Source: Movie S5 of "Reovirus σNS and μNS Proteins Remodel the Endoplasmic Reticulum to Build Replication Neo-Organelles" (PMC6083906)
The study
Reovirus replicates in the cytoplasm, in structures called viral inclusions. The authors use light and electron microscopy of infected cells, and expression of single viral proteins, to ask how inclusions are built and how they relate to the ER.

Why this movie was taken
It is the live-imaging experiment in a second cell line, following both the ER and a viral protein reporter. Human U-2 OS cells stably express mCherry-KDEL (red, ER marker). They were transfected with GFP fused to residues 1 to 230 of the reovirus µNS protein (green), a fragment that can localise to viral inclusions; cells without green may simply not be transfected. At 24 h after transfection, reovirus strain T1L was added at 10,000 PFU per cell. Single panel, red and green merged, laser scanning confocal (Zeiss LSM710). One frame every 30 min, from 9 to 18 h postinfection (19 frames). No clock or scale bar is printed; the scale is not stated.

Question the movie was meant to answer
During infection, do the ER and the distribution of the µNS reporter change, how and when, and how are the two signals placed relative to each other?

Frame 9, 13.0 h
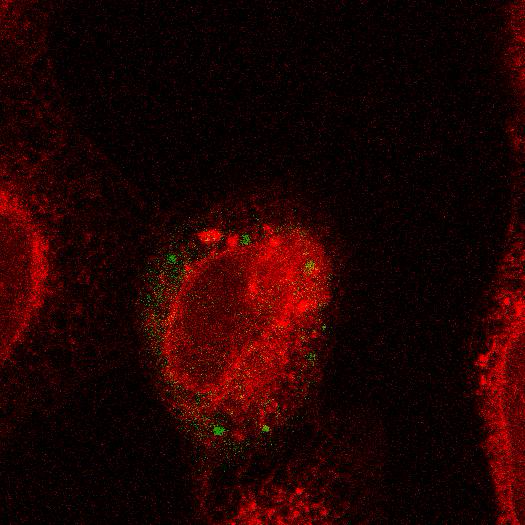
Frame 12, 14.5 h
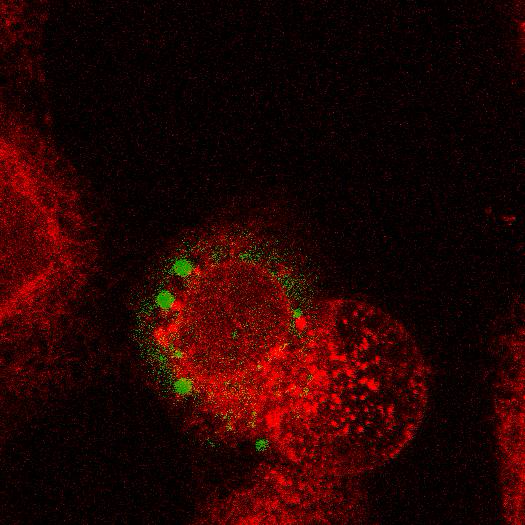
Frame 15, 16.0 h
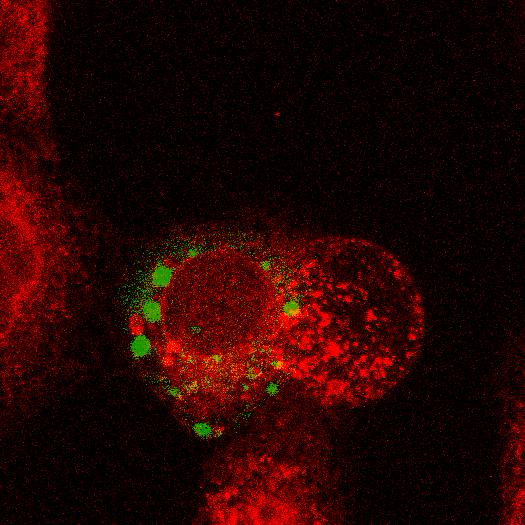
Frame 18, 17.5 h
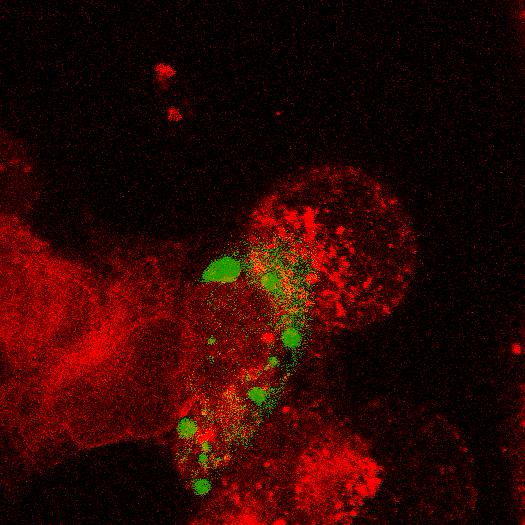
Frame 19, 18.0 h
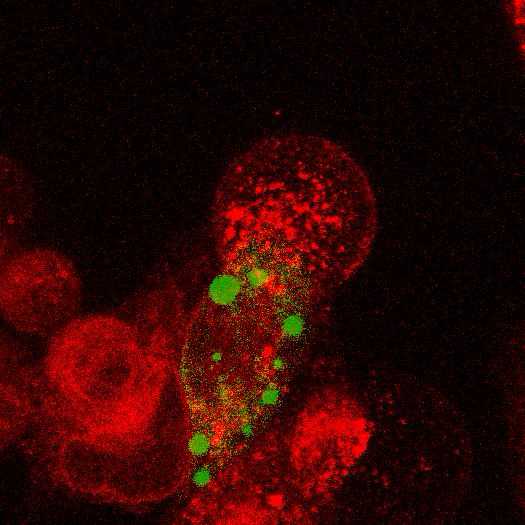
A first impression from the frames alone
Apparent fusion of two inclusions, followed by rounding within 30 min. Seen: two separate large inclusions at 17.0 h, one larger teardrop at 17.5 h and a sphere of similar area at 18.0 h. Inference: this order fits coalescence of a deformable, fluid-like matrix and puts an upper limit of about 30 min on shape relaxation. The contact was not sampled, and one inclusion could have left focus while the other was flattened by the neighbour pressing on the cell.

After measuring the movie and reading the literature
Two reovirus inclusions appear to merge into one
Late in infection, two separate reovirus inclusions in one cell are replaced within 30 minutes by a single teardrop-shaped body, which is nearly round 30 minutes later; fusion is the likeliest reading but contact was never seen, and fusion of reovirus inclusions is already known.

Reovirus inclusions are the cytoplasmic bodies in which the virus replicates. Here a GFP-tagged fragment of the viral protein µNS marks them in one cell. The first reader thought two of them fused between 17.0 and 18.0 h. Real volumes, the moment of contact and fluidity cannot be tested: the movie has one plane and one frame every 30 min.

What is seen is one event in one cell. At 17.0 h two bodies of 434 and 344 pixels lie 28 pixels apart; at 17.5 h there is one 772-pixel teardrop; at 18.0 h one nearly round 769-pixel body, aspect ratio 1.20. The area match to the summed pair holds over six settings, pixels are not clipped and no seam is visible. One correction: only one of the pair faces the diffuse green cap; the other is on the left flank of the nucleus.

Fusion of some kind is the best explanation, at about 70%, and of this exact pair about 50%. One member alone would have to grow 1.85-fold just as its partner vanished, whereas 13 of 13 steps of large inclusions stayed within 0.81-1.31, although only one of these falls in the critical interval. The tail points to the partner's side.

Several results go against it. A smaller inclusion grew 1.80-fold in section during the same interval, so such jumps occur. Another large inclusion probably left the plane earlier. Estimated volume exceeds the pair's sum by 23-56%, so growth, off-centre sections or a third partner is needed. Bulk deformation of the cell does not bring the pair together. Matching all inclusions over 360 arbitrary weight settings gave this pair in 146, other fusions in 134 and no fusion in 80. The pair had come within 8 pixels at 16.5 h and separated again.

A fluid matrix is compatible but untested. The 30 min figure is a conditional upper bound from one body, while neighbours deformed the cell.

The other live movies carry no inclusion marker. The source paper uses this movie for ER contact and does not describe the event; its Fig 4C shows a necked pair without comment. The phenomenon is already known: a review says reovirus inclusions fuse and coalesce, and a 2024 paper cites live imaging of fusion and calls them liquid-like. The original could not be read. What remains is one coarsely sampled example of an expected event.

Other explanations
(1) B left the focal plane while A was cut nearer its widest section, or was flattened, as neighbouring cells pressed in: about 27%. For: single plane; another large inclusion probably dropped out at 15.0 h; E rose 1.80x in the same interval; the cell and nucleus deform in this interval; cheapest in 80 of 360 matchings. Against: needs A's rise and B's loss together; the large area persists at 18.0 h; 13 of 13 steps of large inclusions are at most 1.31x, with the limits stated above. (2) Fusion with a different or third partner (A+TR, B+TR, A+B+TR; TR is a smaller inclusion near the cap): about 20%, included in the 70% for any fusion. For: 134 of 360 matchings; a third partner reduces the volume excess (1.31 versus 1.49). Against: a body is seen near TR's place at 17.5 and 18.0 h. (3) Two abutting bodies overlapping in projection: about 3%. Against: no seam and a single round outline at 18.0 h. (4) Saturation, threshold or splicing artefact: negligible; no clipping and six settings agree.

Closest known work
Nearest opened: PMC6466366, a review that adapts figures from the source paper: µNS structures 'grow and fuse like the VIs in reovirus-infected cells', and small inclusions track along microtubules and coalesce into large perinuclear structures. Same virus, same event. PMC11621325 (opened): states that live-cell microscopy revealed dynamic fusion of reovirus condensates, small merging with larger, citing Bussiere et al. 2017 (J Virol 91, JVI.01371-17), and calls factories dynamic liquid-like condensates. Bussiere itself was tried as PMC5660500 and is not in the open collection; not read, so I cannot say whether it times rounding. PMC12413085 (opened): reovirus factories can merge, fixed cells. PMC3479128 (opened): time-lapse fusion of rotavirus viroplasms. PMC8561643 (opened): rotavirus viroplasms fuse and relax to spheres, with diol and bleaching tests. Left as new: only one example in U-2 OS cells with GFP-µNS(1-230), sampled every 30 min; nothing in principle.

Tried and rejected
Equal area as proof of fusion: rejected, because merging spheres conserve volume, and volume rises 1.23-1.56x. My first matching that favoured A+B by a small margin: downgraded, since over 360 weight settings A+B wins only 146. Area steps of other inclusions as a clean control: weakened, since E rose 1.80x in the same interval. Bulk cell deformation bringing A and B together: not supported, though map residuals are about 10 px and the cell deforms unevenly. Saturation hiding a seam: rejected. The 16.5 h approach as the start of fusion: rejected, as the bodies separated again. Movies S3 and S4 as replicates: no reporter.

